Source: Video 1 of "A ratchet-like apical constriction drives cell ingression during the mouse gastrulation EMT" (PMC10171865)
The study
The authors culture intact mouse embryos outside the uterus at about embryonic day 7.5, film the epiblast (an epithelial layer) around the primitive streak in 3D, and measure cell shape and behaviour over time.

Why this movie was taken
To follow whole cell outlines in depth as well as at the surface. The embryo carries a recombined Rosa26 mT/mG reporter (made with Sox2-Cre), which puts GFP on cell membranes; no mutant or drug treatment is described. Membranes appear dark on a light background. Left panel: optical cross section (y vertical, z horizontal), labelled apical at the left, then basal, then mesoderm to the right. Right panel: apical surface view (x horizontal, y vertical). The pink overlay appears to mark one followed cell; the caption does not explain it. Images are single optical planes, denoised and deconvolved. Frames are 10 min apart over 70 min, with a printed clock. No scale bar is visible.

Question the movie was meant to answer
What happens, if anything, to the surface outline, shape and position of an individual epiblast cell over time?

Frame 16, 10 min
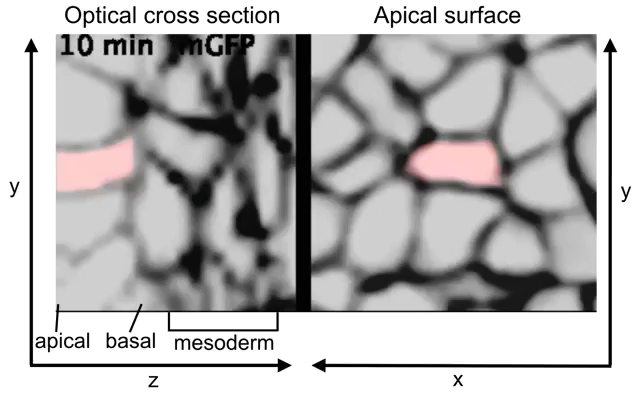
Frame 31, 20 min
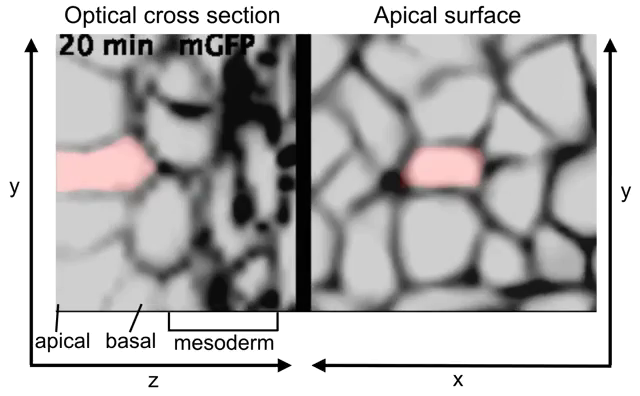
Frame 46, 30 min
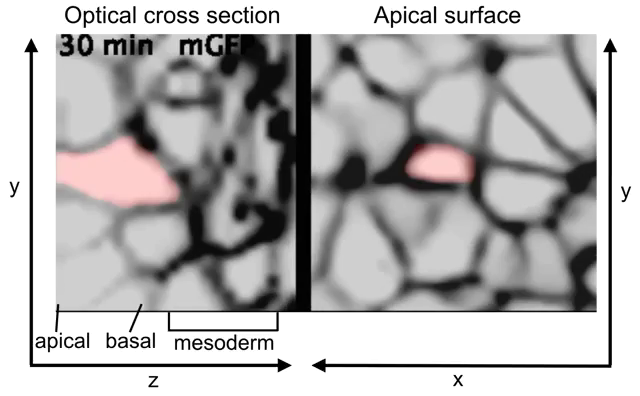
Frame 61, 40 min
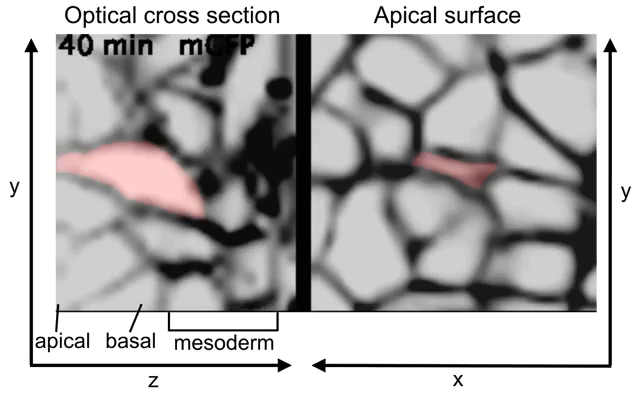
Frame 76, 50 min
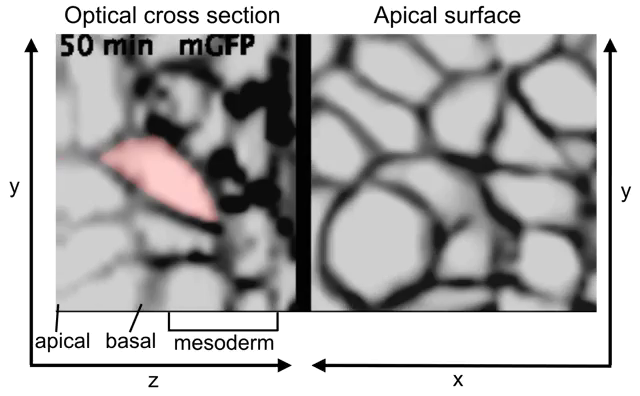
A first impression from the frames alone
The tip advances at a near-constant pace while the apex is attached, then slows and stops around apical release. Seen: between 10 and 40 min the tip deepens by a similar amount each step, by eye about 0.3 of the initial epiblast thickness. The apical area loss speeds up over the same period (about an eighth, a quarter, then over a third). In the step when the apical face is lost (40 to 50 min) tip advance roughly halves, and from 50 to 70 min net depth gain is near zero. Inference: tip advance does not simply scale with apical shrinkage. It may still depend on the cell being held at the surface, for example if neighbours push the body basally against an apical anchor, or if confinement in the epithelium extrudes it. Crawling that simply continued should not stop at release. The tip could also have met resistance in the mesoderm layer at that moment.

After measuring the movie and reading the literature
Cell front pauses while its rear catches up
In one cell leaving a mouse embryo's outer sheet, the deep tip moves inward while the top is still at the surface, then stays put in the displayed slice while the rear follows; this looks like ordinary stretch-then-retract movement, but one cell in one slice cannot show the cause.

What cannot be tested comes first. The tip cannot be followed out of the displayed plane, no other movie opened shows depth, and nothing was cut or perturbed. Everything below is 1 of 1 cell at 8 time points.

Cells of the epiblast leave the sheet by shrinking their surface face and moving inward. The first reader saw one cell's deep tip advance steadily while attached, then slow and stop as the surface face vanished, and suggested the advance may need attachment.

The curve is there. From 10 to 40 min the tip deepens by 22, 24 and 24 px per step while the shown surface area falls by 14.5, 23.5 and 36%. Then it moves +16, -8 and +4 px. A control supports this: the basal end of the non-ingressing cell above stays within 6 px through 50 min, and relative to it the tip still gains about 20-27 px per step, then 15, then nothing net. Depth drift is therefore not the explanation through 50 min. The first slowing is modest, about 0.7 rather than half, and within the reach of a 1 um z-step.

The displayed body does not stop with the tip. After the face goes, the visible rear advances 110 px and the centroid 54 px. This fits stretch, then retract, and speaks against an advance that needs the anchor. Evidence against my reading: the rear comes from the same slice, it is hidden by the crop edge before 50 min, the centroid gains only 7 px at 50-60 min, and section area doubles and then falls 62%, more than simple stretching and shortening predicts.

That area loss, and the poor match of the 60 and 70 min sections (r = 0.32) beside well-matched surfaces (0.61), mean the tip may continue unseen. This is one of the first reader's own refutation conditions and it stays open.

The paper shows this cell in Fig 1-supp 1A and sketches elongation then exit in Fig 1C. Its measurements in Fig 2 and Fig 2-supp 1 concern the apical surface. I found no plot of tip depth. The surface view lies below the true apical membrane, so release time is blurred. The nearest opened paper, PMC6450669, already describes streak cells with a thin apical projection that is retracted after exit. Only the timing of one tip's pause is left.

Conclusion (inference): probably ordinary tail retraction, with a substantial chance of a slice artefact. The mechanical idea is untested and not supported.

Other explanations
1. Slice artefact as main cause of the apparent arrest, about 28%, and a likely contributor in any case. The tip continues out of the displayed y-z plane, or the plane was re-picked. For: 62% loss of section area, poor 60-70 min match despite a matching surface. Against: the 50-60 min sections match well (0.66) and the tip already fails to advance there (-8 px). Simple depth drift of the epiblast border is excluded as the cause through 50 min.

2. Tip meets resistance in the mesoderm, about 7%. For: dark membrane-rich profiles touch the tip from 40 min. Against: similar profiles lie ahead at 20-30 min while it advances, and the tip (x about 215) is well short of the right edge (about 295). No force measurement.

3. Advance depends on an apical anchor or squeezing by neighbours, about 5%. For: timing roughly coincides with loss of the apical face in 1 of 1 cell, and the tip's lack of net gain survives the neighbour control. Against: the displayed body keeps moving inward after release. The surface view is a plane below the true apical membrane, so the release time is uncertain. No perturbation.

A neighbour's outline is large and round at 50 min in the surface panel, possibly mitosis; one coincidence, untested.

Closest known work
Nearest opened: PMC6450669 (passages). Membrane-GFP imaging of mouse streak: bottle-shaped cells with a thin apical projection, which cells just outside the streak retract before adopting a round shape. Same: apical process retraction on exit. What is left as new: only the timing of one tip's pause against loss of the apical face, n = 1, cause untested. Later embryonic mesoderm speed there is about 0.67 um/min.

PMC10171865 (source, passages): same cell and same elongate-then-exit sequence; no tip kinematics found.

PMC8296657 (opened, review): zebrafish neural crest cells detach apically, round up basally, bleb, then become protrusive. Same: a rounding phase after apical detachment. Differs: tissue and species.

PMC3704669 (opened): nuclear tracking in mouse epiblast and mesoderm; basal nuclear movement 0.54 um/min, uncorrelated with neighbour distance. Differs: no membranes.

Search hits not opened: PMC7616279 (crowding-triggered delamination), PMC4029171 (chick ingression), PMC10112906 (fly follicle cells, ingression then migration).

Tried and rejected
Whole-section, band-wise and cell-masked correlation as drift correction: contradictory shifts; replaced by neighbour basal ends. In that neighbour segmentation the pink cell is picked up only to 40 min and the lower neighbour merges with others at 20-30 min, so only the upper neighbour is used as a full series. Single-row basal-border trace: noisy, and its bottom rows hit the printed labels; dropped. Repeat in videos 3 and 4: no depth view. Treating 120 frames as data: there are only 8 time points. My earlier statement that drift could not be calibrated is withdrawn for 0-50 min.

